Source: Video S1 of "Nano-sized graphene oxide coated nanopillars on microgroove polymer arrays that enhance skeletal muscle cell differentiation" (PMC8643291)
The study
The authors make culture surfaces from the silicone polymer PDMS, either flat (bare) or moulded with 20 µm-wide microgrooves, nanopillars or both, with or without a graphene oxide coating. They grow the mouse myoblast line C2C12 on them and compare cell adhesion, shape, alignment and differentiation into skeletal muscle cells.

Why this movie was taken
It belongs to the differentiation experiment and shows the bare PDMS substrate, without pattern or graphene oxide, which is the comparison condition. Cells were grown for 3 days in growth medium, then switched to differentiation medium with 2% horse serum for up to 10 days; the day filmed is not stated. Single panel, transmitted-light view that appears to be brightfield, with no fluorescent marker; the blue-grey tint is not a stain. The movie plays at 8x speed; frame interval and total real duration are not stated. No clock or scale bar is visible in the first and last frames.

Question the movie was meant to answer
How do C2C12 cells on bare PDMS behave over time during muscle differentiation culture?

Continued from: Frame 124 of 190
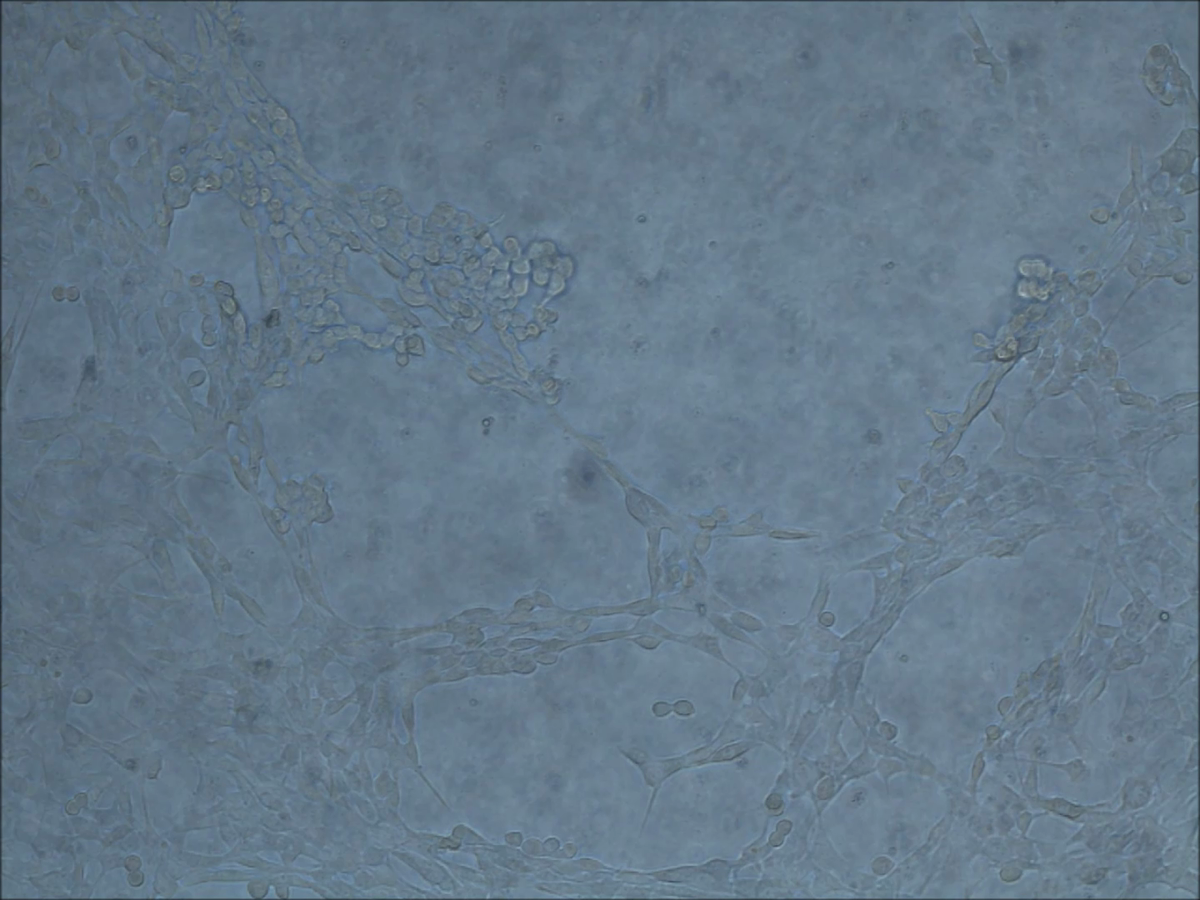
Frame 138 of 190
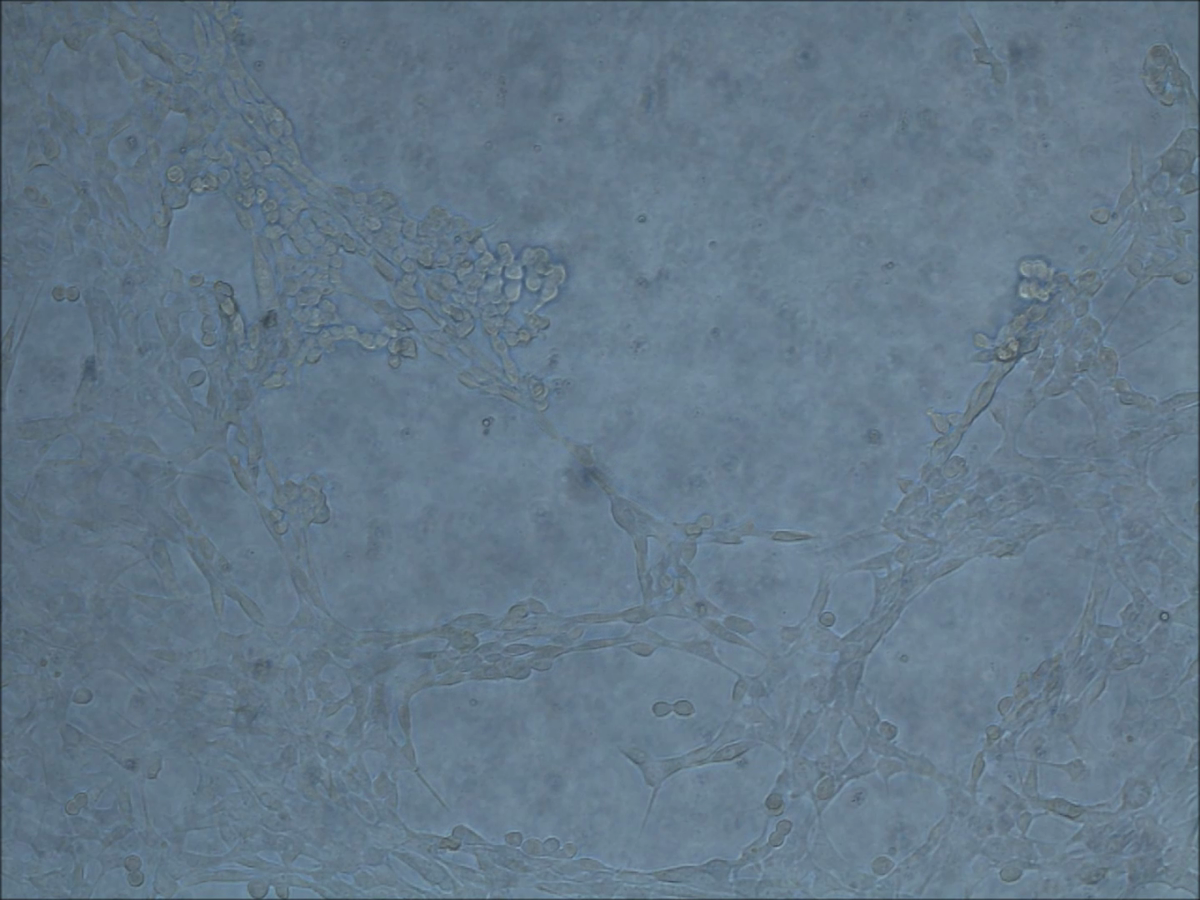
The link on the junction's far side begins to fail. Early in the interval the lower edge of the cell bridging junction and spindle lets go of the spindle and snaps back, gathering into a compact, sharply outlined body on the junction side. What remains is a faint bridge through the small piece that carried the upward projection. The slender spindle itself does not move, so it is probably still anchored and acts as the fixed end of the stretch.

The junction moves fastest at the same time, as it would if a restraint on that side had been lost, and then creeps on without recovering. The triangular cell, its short vertical strand and the neighbouring strand travel together toward the lower cord and into the enclosed area, while debris there stays put. The middle of the lower cord shifts further too, in keeping with yielding adhesions rather than a contraction that relaxes.

The knot and the grape-like cluster move with the junction, so load still reaches the upper sheet. The thin strand is faint beside the knot, but its two ends keep their distance, so it is probably intact. The isolated pair is unchanged, with no visible fusion or twitching.

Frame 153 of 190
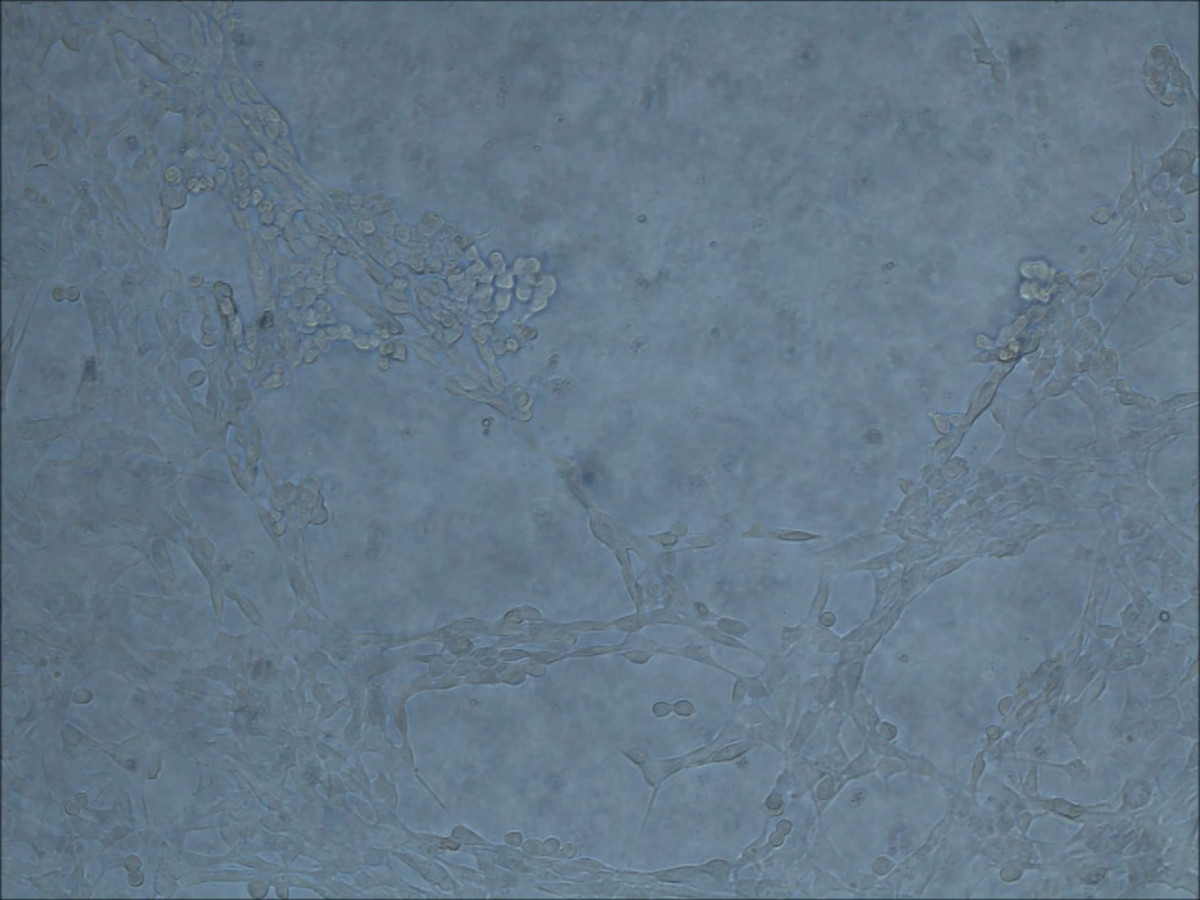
The far-side link now parts. The compact cell on the junction side separates from the small piece at the tip of the slender spindle, and by the end a clear gap about a rounded cell wide lies between them. The spindle, which had held its place, begins to shift back the other way with the small piece still attached, as an elastic cell would on losing its load. A fine tether could be out of focus, but movement of the two sides in opposite directions makes a real separation likely.

The junction speeds up as this happens, after a slow start and with most of the movement at the end. The triangular cell, the thin strand and the vertical strand slide together into the enclosed area, and the thin strand moves off a dark smudge that stays put. The knot, the grape-like cluster and the sheet behind them quicken in the same phase, so the release reaches the upper sheet. Loss of this restraint, slipping of adhesions under sustained actomyosin tension, or both could account for it; a brief contraction is possible, and only a later recovery would favour it.

The thin strand is still visible between knot and junction. The lower cord shifts slightly further, and the isolated pair is unchanged. I see no fusion or rhythmic twitching.

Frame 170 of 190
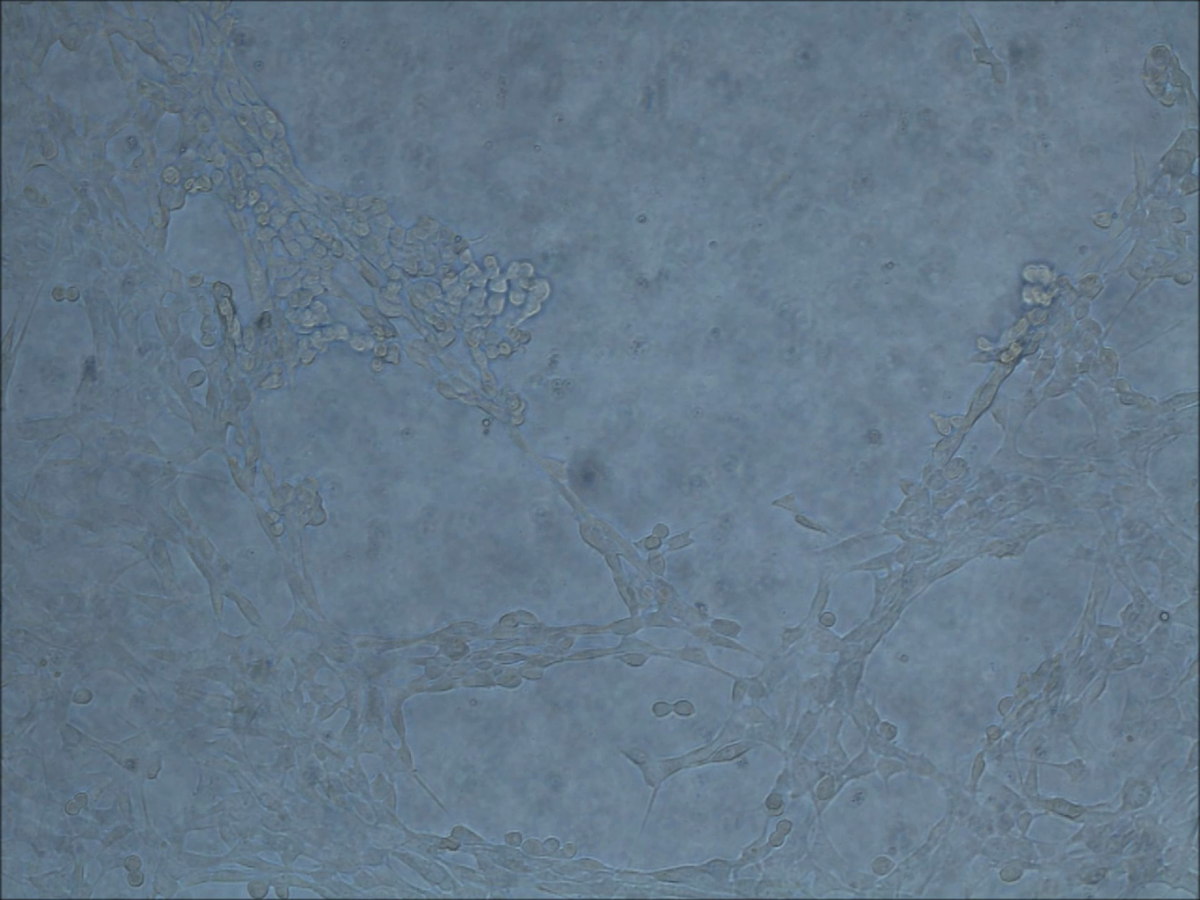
With the far-side link parted, the cells on either side recoil. The slender spindle cell swings away from the junction and tilts toward the cord behind it, with the small pointed piece still at its free end. It moves quickly at first and then slows, as a stretched cell would when its load is released. On the other side, the compact cell next to the rounded ones shortens and tilts, and the rounded cells show a sharper outline. No bridge is visible between them, and active retraction could add to the recoil.

With less opposing pull, the triangular cell and vertical strand creep further into the enclosed area at a falling rate without rebounding, so a released restraint or slipped adhesion explains the previous late shift better than a twitch. The upper thin strand is easy to follow to the knot and has kept its length; those contacts probably still carry load. The lower cord moves only a little.

In the last frames the sheet across the upper gap, which had been creeping very slowly, shifts suddenly away from the gap, most near its own far edge. An adhesion there has probably slipped too. The isolated pair is unchanged, and neither fusion nor rhythmic twitching is visible.

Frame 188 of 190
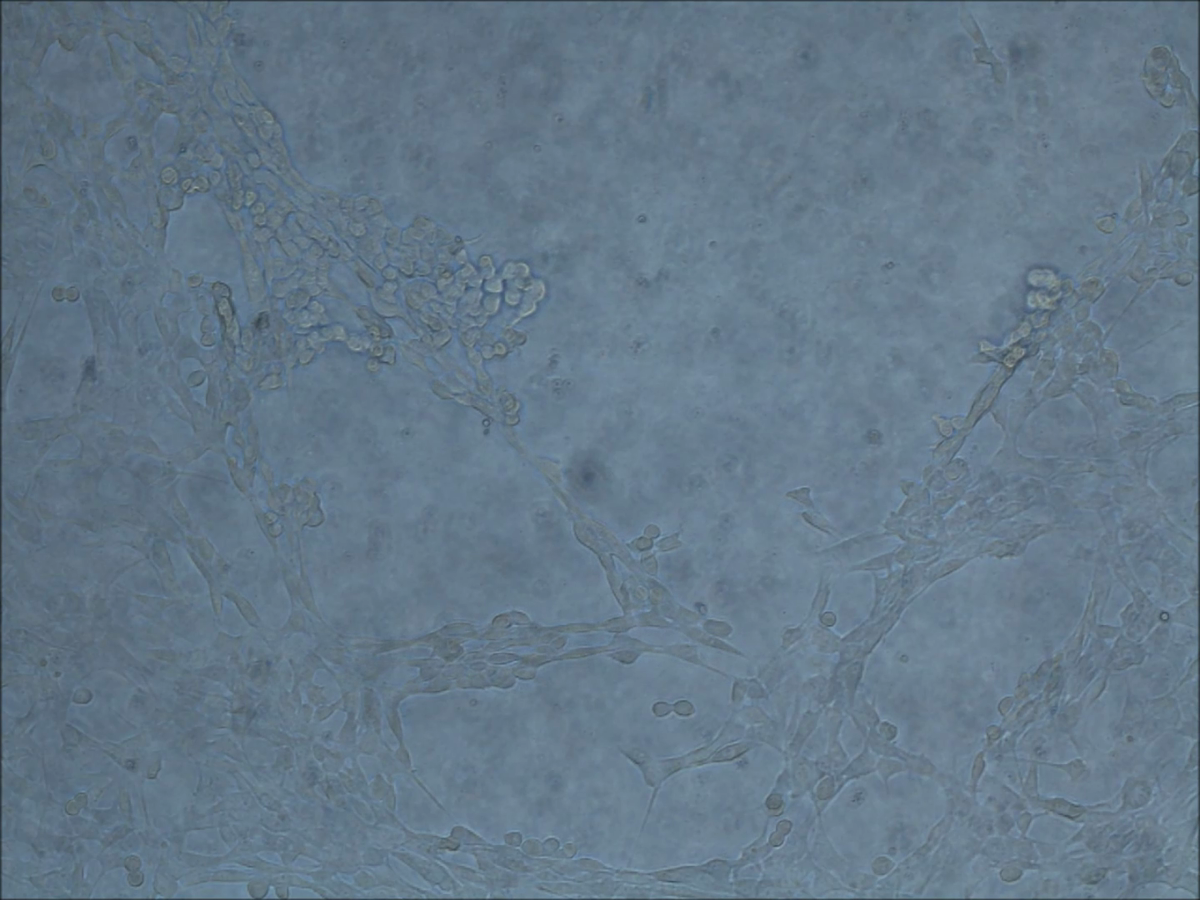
A second connection gives way on the network's far side. The spindle-shaped cells below the junction draw their pointed ends away from the sheet they had reached, and near the end the lower cord jumps within one frame toward the enclosed area and back along its length. Its end nearest the far sheet moves most, about a quarter of a rounded-cell diameter; the vertical strand, junction and grape-like cluster move less, and the debris and isolated pair not at all. A contact probably slipped or tore there and the tense cord recoiled. This reverses a small part of the cord's earlier sideways displacement, but it spreads from a freed end and is not followed by relaxation, so it is unlike a twitch.

Until then the junction creeps on into the enclosed area, while the spindle released earlier draws back toward the cord behind it and tilts more steeply. Across the upper gap, the opposite sheet retreats faster than before, and a cell with a long process at its edge shortens. The upper thin strand still joins knot to junction.

Across the movie, these cells rearrange mainly by one-way pulling and loss of contacts, consistent with weak anchorage on bare PDMS. I see no fusion or rhythmic twitching, but unlabelled images cannot exclude early myotubes.

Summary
C2C12 myoblasts grip adsorbed proteins through integrins and pull on one another through actomyosin. Differentiation normally adds alignment and fusion into myotubes. On flat PDMS, the cells begin as cords and rounded clusters around cell-free areas (frame 1), probably because cell-cell cohesion outcompetes weak anchorage. The network then retracts by nearly one-way pulling. From the start, the sheets on both sides of the upper gap slide apart, each as a connected layer. The central junction slips from about frame 27 and slows until frame 43. Creep follows until the lower cord, held until then, yields between frames 91 and 111 and its strands draw together. The link to the far-side spindle cell starts to fail near frame 130, parts by frame 153, and both sides recoil by frame 170. A far contact of the lower cord then gives way at frame 187, and the cord jumps back. Debris and the isolated rounded pair stay put, excluding stage drift. The upper thin strand keeps its length within a few per cent while the junction travels, so its cell-cell contacts outlast the substrate adhesions around it. Times are frame numbers because real intervals are unknown.

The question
The movie answers this partly. It shows clearly that the cells on bare PDMS stay in an irregular network with no common direction, keep many rounded clusters, and are pulled about as connected groups (compare frames 1, 43, 111 and 188). Slips, creep with little rebound, and the partings at frames 130 to 153 and 187 fit weak, uneven anchorage, though adhesion was not measured. In other work, C2C12 cultures on fibronectin-printed PDMS typically delaminated before one week of differentiation, which precluded significant myotube formation (PMC4924097), and PDMS's hydrophobicity is reported to hinder prolonged cell adhesion (PMC4673458). I see neither fusion nor rhythmic twitching. Without nuclei or myosin labelled, differentiation cannot be judged and early myotubes cannot be excluded. The filming day is unknown, and no grooved or coated surface is shown, so this movie alone cannot attribute the behaviour to missing topography or graphene oxide.

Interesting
First, anchorage differs locally: the junction travels about five rounded-cell diameters and the grape-like cluster about four, while the isolated pair and the branched cell near it barely move (frames 1 to 188). Patchy matrix adsorption could explain this, or simply lower load on unconnected cells. I am confident of the difference, not the cause. Labelled fibronectin, paxillin imaging and traction microscopy would separate these.

Second, the failures look like releases of stored tension. The junction speeds up and then slows after each slip, both sides recoil after one link parts (frames 149 to 170), and the lower cord jumps back when a far contact goes (frame 187). I am fairly sure of the recoil; focus could hide a tether. Laser-cutting a strand, with or without blebbistatin, would test it.

Third, the speed may be unusual. If 8x playback is the only acceleration, these shifts may have taken only minutes or less, which would favour peeling of a pre-stressed layer or fluid disturbance over migration. I am unsure without a frame interval. Timestamped imaging under controlled flow, with viability and myosin heavy chain staining afterwards, would help.

